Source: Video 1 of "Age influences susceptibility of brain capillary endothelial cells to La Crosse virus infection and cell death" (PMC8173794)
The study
The authors isolate brain capillary endothelial cells (BCECs) from weanling (about 3 weeks) and adult (over 6-8 weeks) C57BL/6 mice, grow them to confluence, expose them to La Crosse virus (LACV) for 1 h, wash, and follow infection and cell state.

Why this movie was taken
To follow cell death live after infection. It appears to show LACV-exposed adult BCECs; the virus dose is not stated for the movie, and the text does not explicitly rule out a mock well. Phase contrast (grey) is overlaid with Cytotox Green, a dye marking dead cells; green is not a virus label. Single panel, IncuCyte imager, 10x objective, images planned every 3 h. Printed clock runs from 0 to 3 days. Scale bar 400 µm; field 1.75 x 1.29 mm.

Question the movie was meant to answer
How do the dye signal and the appearance of the cell layer behave over 72 h, and where in the field?

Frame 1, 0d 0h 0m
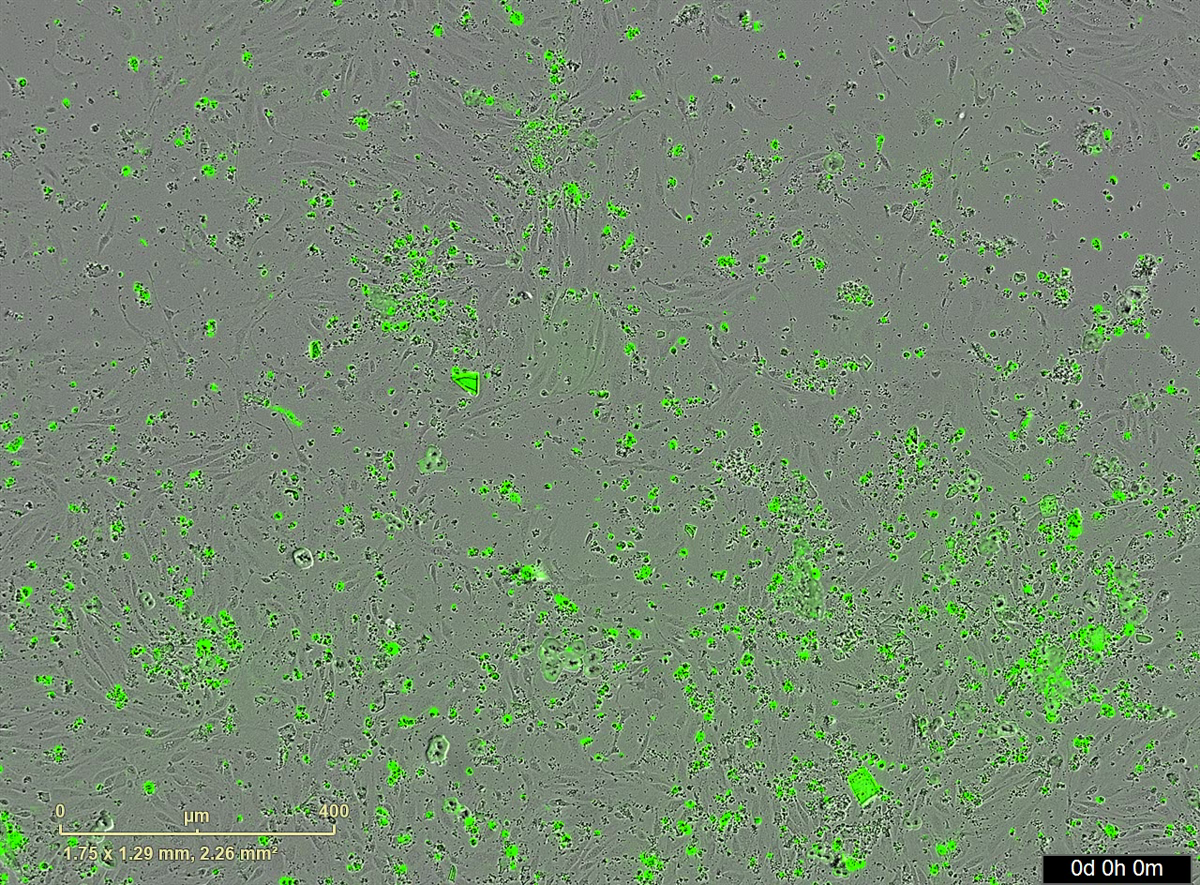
Brain capillary endothelial cells line the vessels of the blood-brain barrier, where they flatten into a thin sheet and seal their borders with tight junctions. In culture they spread as long, thin cells that align with their neighbours. La Crosse virus is an RNA virus that copies itself in the cytoplasm, and the experiment asks whether exposed cells can survive that or will die and open the layer. Cytotox reports the outcome: intact membranes exclude it, while a ruptured cell lets it in to bind DNA and fluoresce.

At the start most of the layer is alive. Flat, spindle-shaped cells run in swirling streams and carry no dye, though in the smoothest areas very thin cells are hard to tell from bare substrate. The dye already marks many small, compact bodies, often clumped and densest in the lower right part of the field. A new infection is unlikely to have killed cells so soon, so these are probably dead cells and debris left from isolating the capillaries, lying on the layer. The few sharp-edged bright pieces look like non-cellular fragments that fluoresce or adsorb dye. Death caused by infection must therefore appear as new signal above this baseline, ideally with spindle cells rounding up or detaching.

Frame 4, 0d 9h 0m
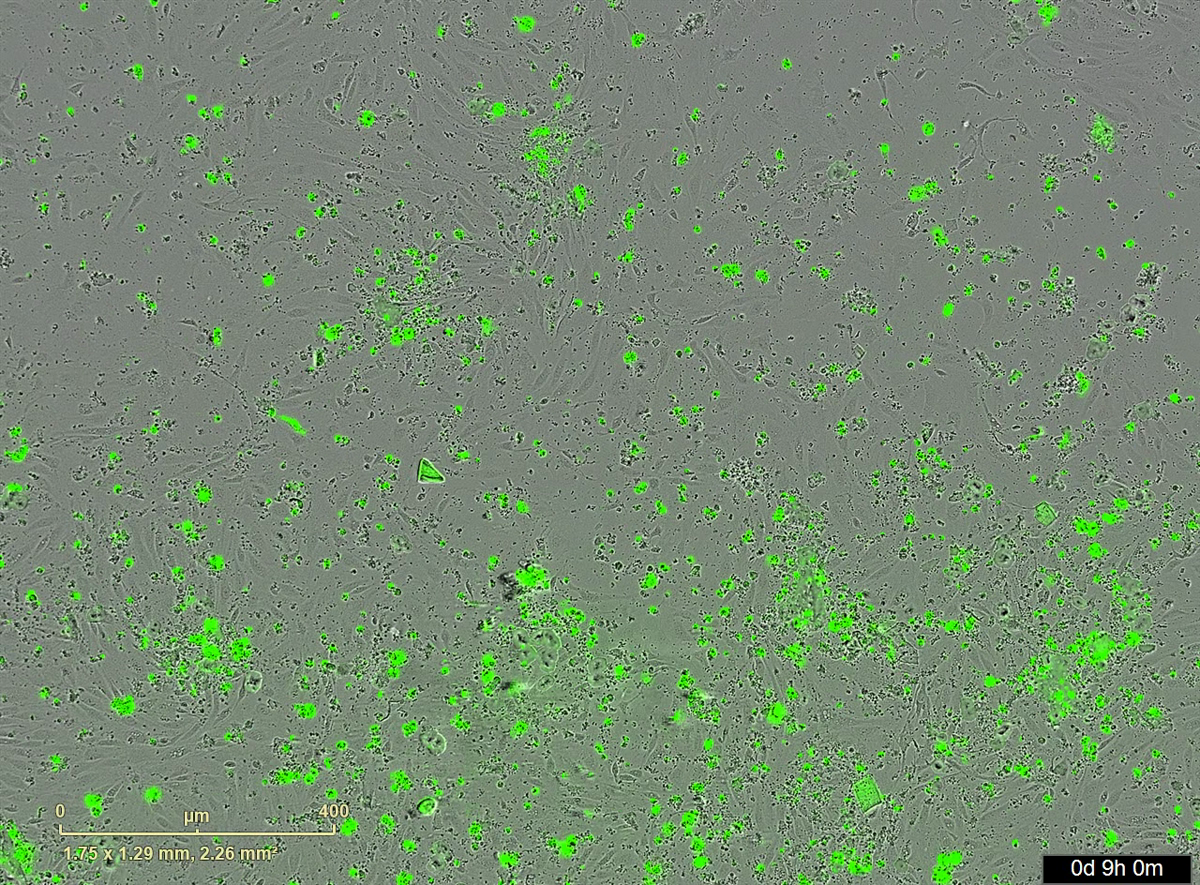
The endothelial layer is still mostly alive and moving nine hours in, with no wave of death but with at least one cell dying. In the sparse upper right, a spindle cell that lay flat and dye-free through 6 h, beside an older dye-positive body, has contracted into a small, partly dye-positive remnant, so its membrane is failing now. A little below it, a bright body appears by 3 h where only a thin outline lay at 0 h and then stays put; this could be another death or an arrival. Other spindle cells keep their flat shapes and exclude Cytotox, and some become thinner and longer, which fits crawling.

Most of the signal reorganises: many scattered dye-positive specks give way to fewer, larger bright clumps, including in the lower left. Crawling cells probably sweep loose, sticky remains together, although engulfment or settling could contribute. The sharp-edged triangle shifts and turns, supporting the earlier reading that it is a loose fragment. A faint dye haze spreads around the pale, rounded bodies in the lower centre, where neighbouring spindle cells do not visibly round up, so drifting or out-of-focus debris is as likely as local death.

So few deaths this early could be ordinary culture loss. If the cells are infected, viral copying could be under way before membranes fail; in human neuron and astrocyte cultures, LACV lysis was seen at 48 hours [PMC6236894].

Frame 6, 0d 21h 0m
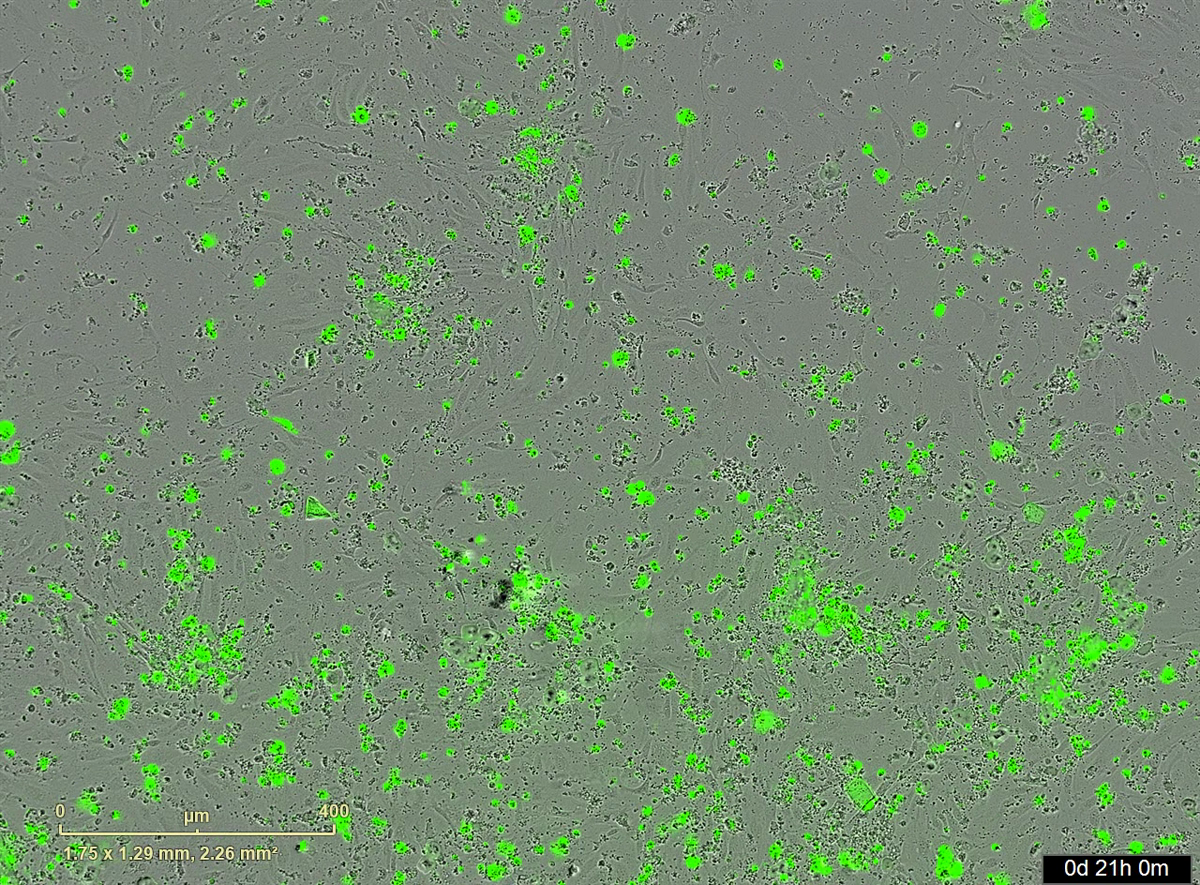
The endothelial layer remains largely intact at 21 hours, but individual cells have now clearly died within it. Between the 12 and 21 hour scans, a flat, dye-free spindle cell with a long process in the sparse upper right is replaced by a compact, dye-positive body at the same spot. Flat cells in the upper centre-left and at the left of the field are replaced in the same way. Other cells have drawn up into granular, rounded bodies that still exclude Cytotox, or barely take it up, as expected of cells that shrink before their membranes fail, probably by apoptosis. Most neighbouring spindle cells still lie flat and unstained in their streams, so these deaths are scattered. Nothing here shows whether virus caused them.

The dead material on top of the layer also keeps gathering. Cytotox signal becomes stronger and denser in clumps that already existed, mainly in the lower left and the lower centre-right, while the sparse upper right gains a few compact bodies rather than clumps.

Sweeping by crawling cells could explain much of this. The triangular fragment travels roughly 150 µm past a dye-positive sliver that hardly moves, so loose material is being carried locally or drifting rather than the whole view shifting. Growing foci could hide further deaths beneath them.

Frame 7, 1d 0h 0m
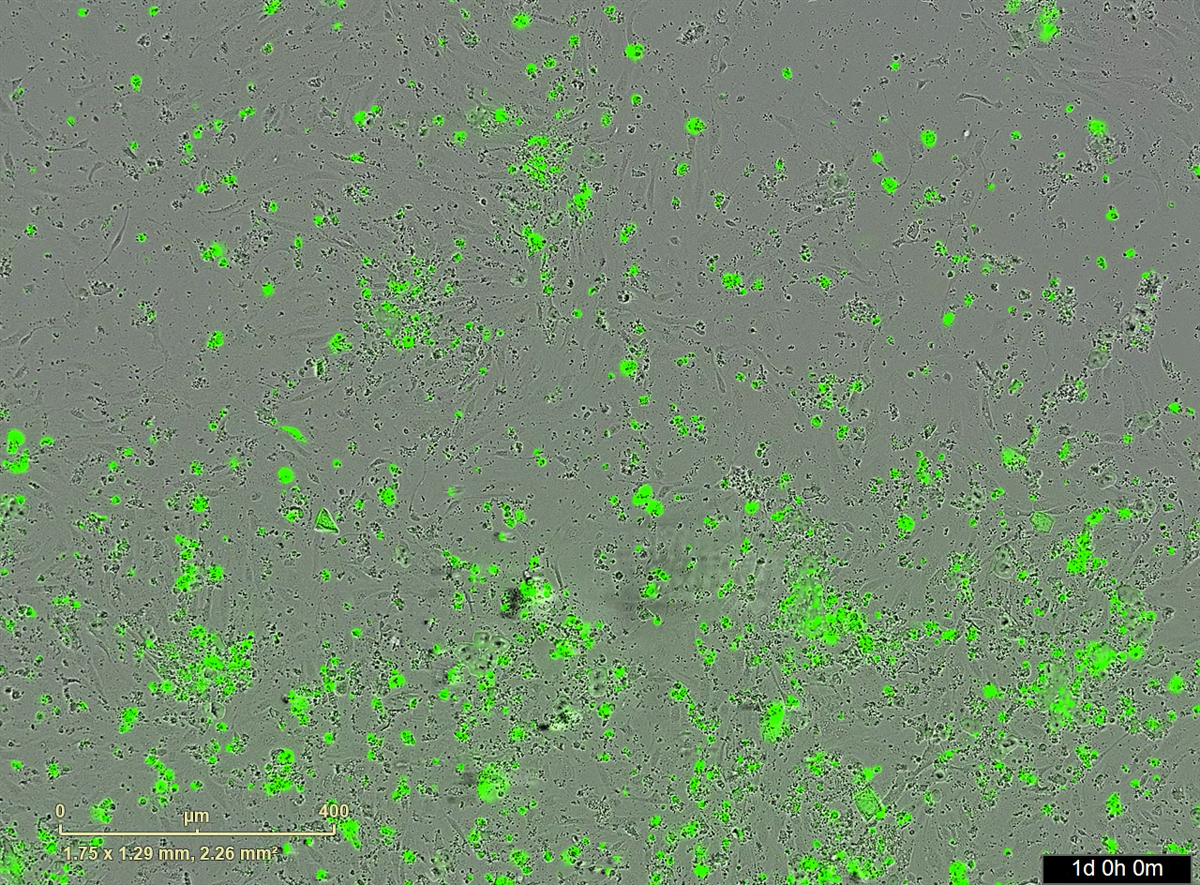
The endothelial layer comes through its first day without a wave of death, while single cells complete their deaths. In the upper centre and upper left, two cells that had drawn up into granular, rounded bodies by 21 hours now take in Cytotox where they lie, so their membranes have begun to fail. Elsewhere another cell has just shrunk into a compact, dye-free body. Once a small shift of the whole view is allowed for, most older dye-positive bodies, including the triangle and sliver, keep the same positions relative to one another, so loose remains have nearly stopped moving. Spindle cells between them stay flat and unstained, with no gaps opening.

Changes in the dead material are local. A hazy clump about 45 µm across appears in the lower centre-left, where only small specks lay before, and a body in the lower centre-right grows and lengthens. The new clump is wider than one nucleus and blurred, so floating dead material probably settled there, though several cells dying together could look similar. A small clump just right of the triangle also brightens, possibly from a fresh death. Meanwhile the lower-left focus loosens slightly and the lower-centre haze fades, which favours drifting debris over spreading death there. If virus is replicating, most of these cells have yet to lose membrane integrity.

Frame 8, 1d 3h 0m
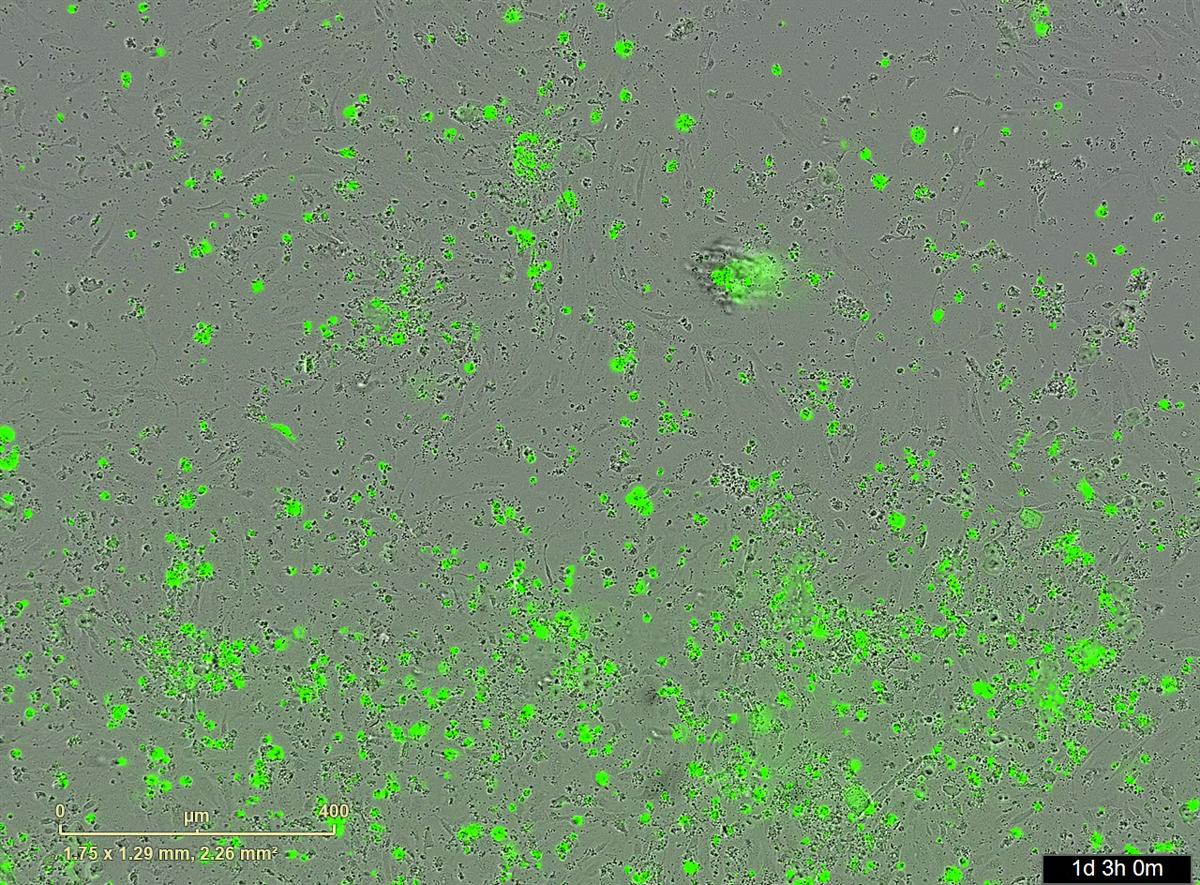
The endothelial layer still shows no wave of death at 27 hours, although scattered cells go on dying and loose material above them moves again. In the upper part of the layer, the cell that had shrunk into a dye-free body by 24 hours now takes in Cytotox, and a rounded cell that was weakly stained then has become bright. A dye-positive body that appears on smooth background near the far right edge has no visible precursor, so it is more likely an arrival.

A blurred, dye-positive clump over 100 µm across now lies over the sparse upper right. Its streaked outline and offset dye suggest that it was floating and moving as it was imaged. It overlies an attached dye-positive cluster, about 30 µm across, that was already there at 24 hours. It probably drifted in; no matching hole shows that it peeled from the layer here.

Elsewhere the hazy lower-centre-left clump has gone, the elongated lower-centre-right body has faded to a granular patch, and the triangle has left its place while the sliver stays. A membrane-ruptured cell should not regain dye exclusion, so these losses fit removal or dispersal of remains rather than recovery. My earlier view that the remains had nearly stopped moving holds only for the attached ones.

Spindle cells still lie flat and unstained between the foci. Faint new haze in the lower right could be out-of-focus debris or scattered fresh death.

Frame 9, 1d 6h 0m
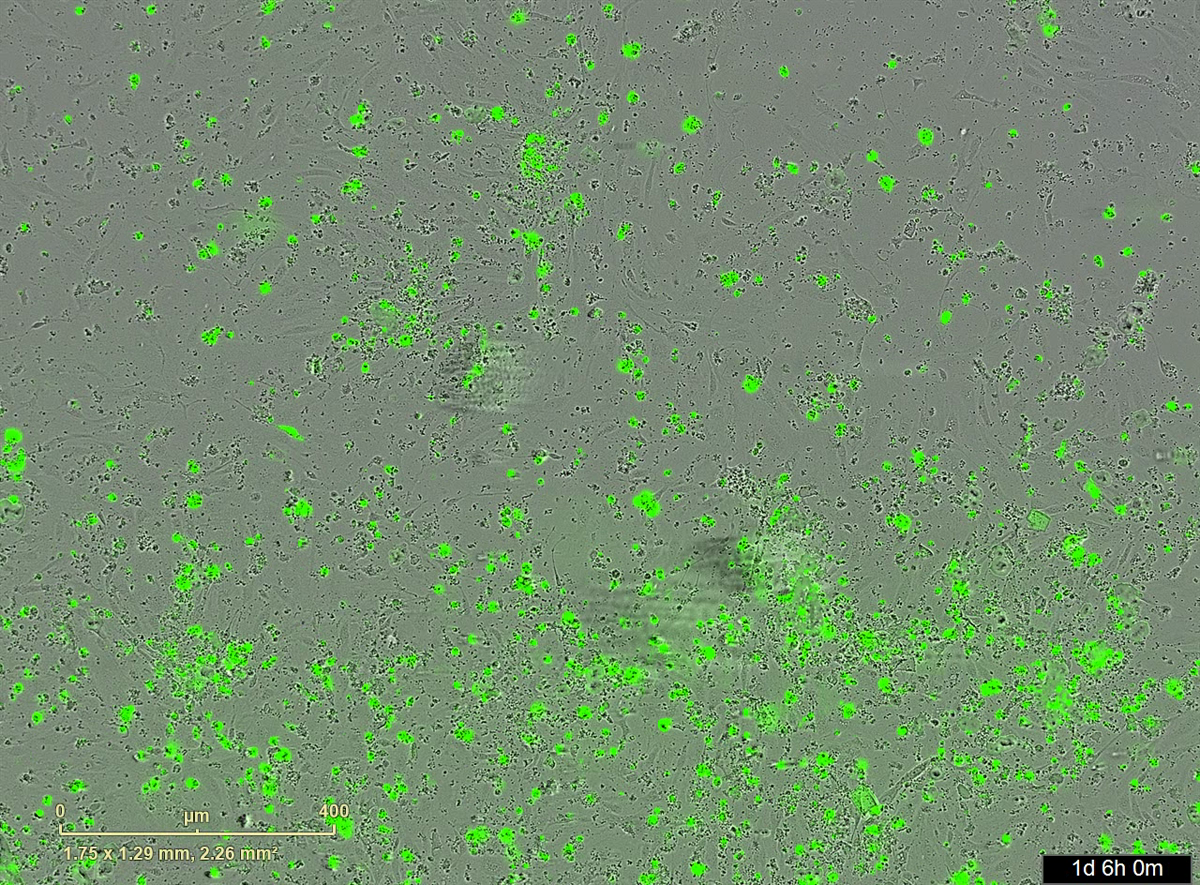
The endothelial layer still shows no wave of death at 30 hours; loose dead material accounts for most of the change, with single deaths among it. In the upper right-centre, a cell that was already shrunken and dye-free at 24 and 27 hours now takes in Cytotox, so about six hours separate its collapse from membrane failure. Other cells draw in their processes without staining.

The large clump has left the sparse upper right, exposing intact background with no hole, which supports drift rather than local peeling. The attached dye-positive cluster that lay under it is still in place, much as at 24 hours. Streaked, blurred shadows with weak dye now lie left of centre and across the lower centre. They probably come from floating sheets or aggregates, though I cannot tell whether any is the same clump or a piece of this layer lifting off elsewhere.

Beneath them, spindle cells remain flat and unstained; one slender cell in the lower centre keeps its position and long process. A small cluster near the centre has become brighter and larger, so a fresh death there is possible, but settling debris would look similar. The lower-centre focus also rearranges, losing bright bodies on one side while others appear nearby, so redistribution explains this better than spreading infection there.

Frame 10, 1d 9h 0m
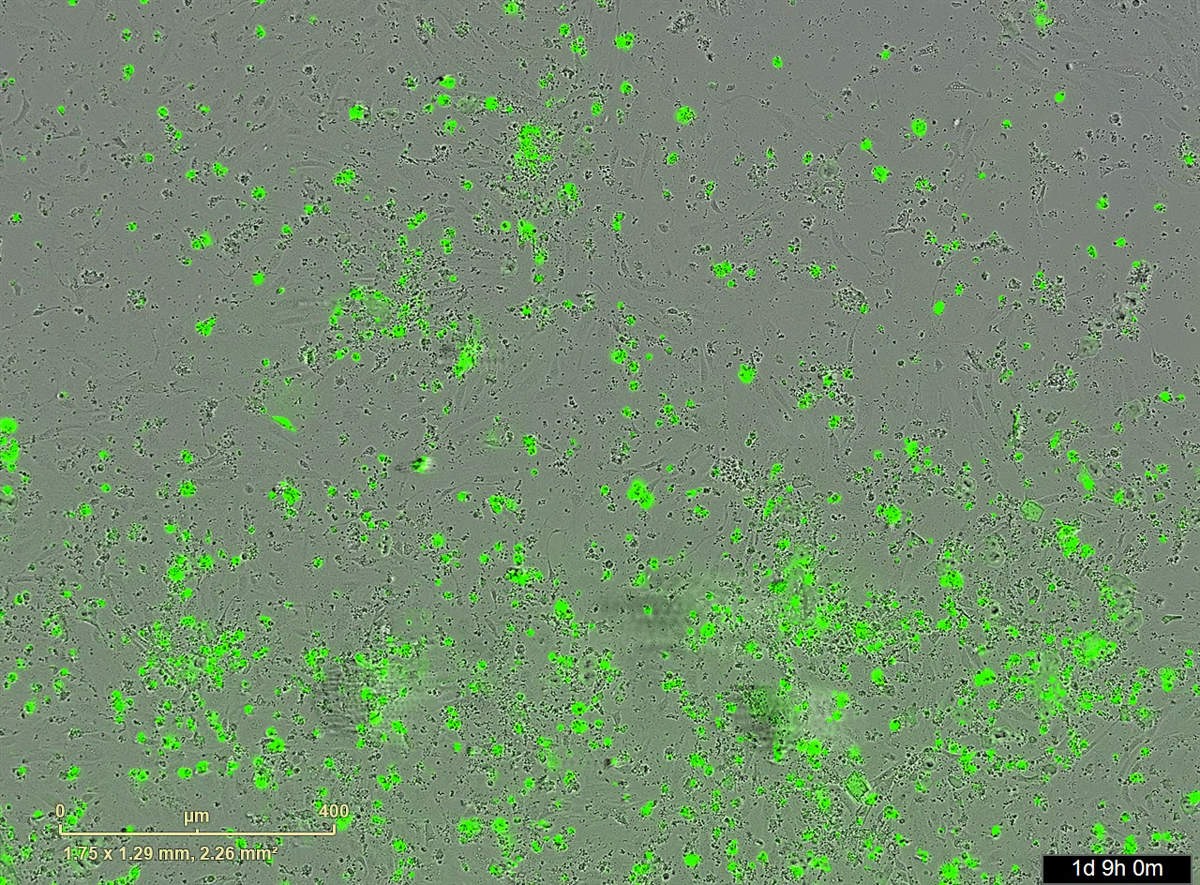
The endothelial layer remains mostly alive at 33 hours, but two more cells finish dying in view. One in the upper left was spread at 21 hours, contracted over the next scans and is now a rounded, dye-filled body. Another, just above the lower-centre focus, had rounded by 27 hours and now takes in Cytotox. In the sparse upper right, a further cell has rounded without staining. Shrinkage hours before dye entry probably means apoptosis followed by membrane rupture.

The site left of centre gives the clearest check on the shadows so far. The streaked shadow there has largely cleared, and flat, unstained spindle cells now show in streams around and below it with no gap. It was therefore probably floating material rather than local peeling, with a compact dye-positive body left behind or uncovered. Similar blurred shadows now lie over the lower left-centre and lower centre-right, fitting loose aggregates that drift between scans.

The slender cell in the lower centre keeps its place while the tip of its long process bends into a hook, as expected of a living cell exploring its surroundings. The paired bright bodies above it barely change, so they are attached. A smeared dye-positive body left of centre looks mobile, and the lower-centre focus again loses some bright bodies and gains others. Killing is scattered rather than widespread, and its cause is not shown.

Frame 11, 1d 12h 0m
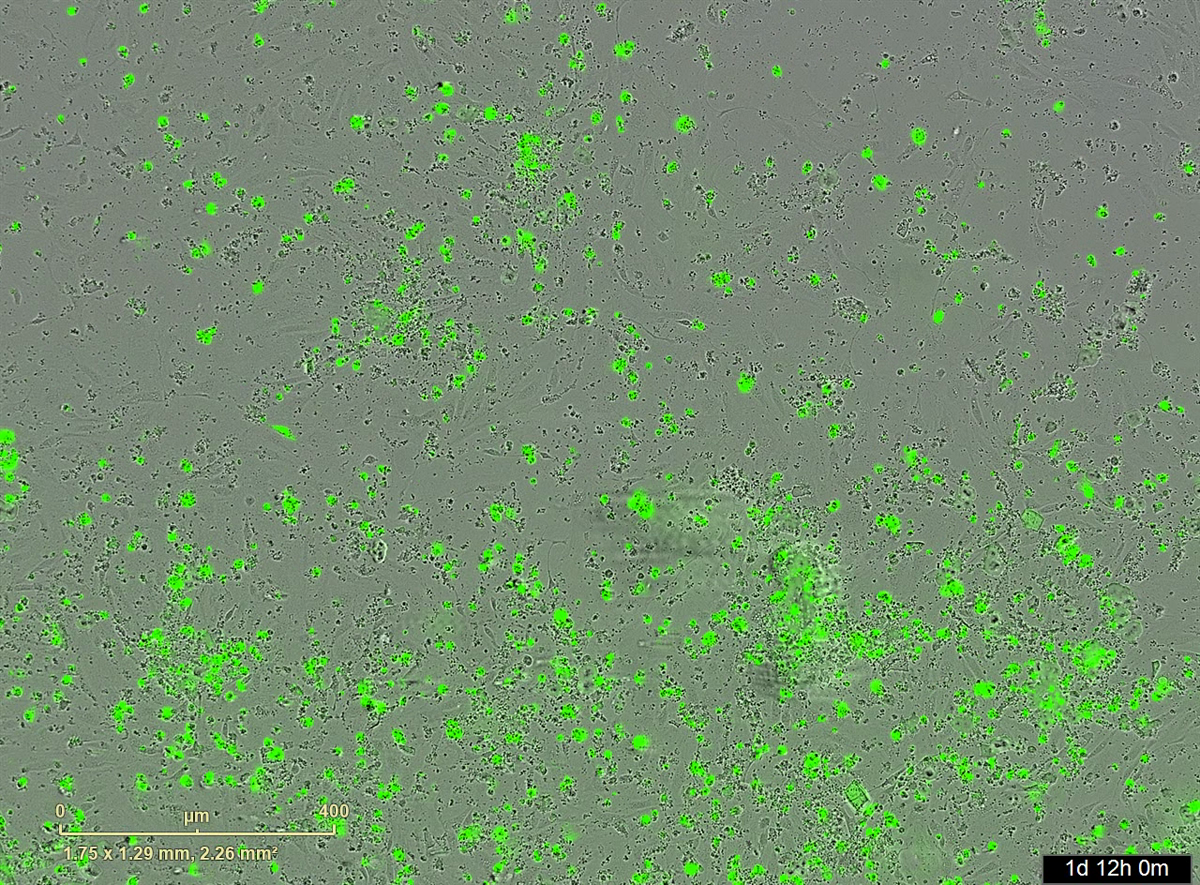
The endothelial layer still shows no wave of death at 36 hours, but one cell after another is lost from it. In the right half of the upper layer, a cell that had pulled in to a thin strand at 30 hours and a compact, dye-free body at 33 hours now takes in Cytotox. Right of centre, a spindle cell that was flat as late as 33 hours has abruptly rounded and still excludes the dye.

Dead material meanwhile leaves some sites and piles onto others. The shadow over the lower left-centre has cleared to show unstained cells and attached remains with no obvious hole, so it too was probably floating. The smeared body left of centre has gone. The compact bright body above it, which I took as left behind or uncovered, has also largely vanished, so it was loose.

The lower-centre focus becomes denser, with stronger Cytotox signal and a raised, blurred rim. An aggregate has probably settled on it, although a patch of dying cells lifting there could look similar. A rounded, bright body appears alone below centre; it could be a fresh death, but its soft edge equally fits a recent arrival. The slender cell keeps its hooked process, and most neighbouring spindle cells stay flat and unstained, so the deaths that can be followed are scattered.

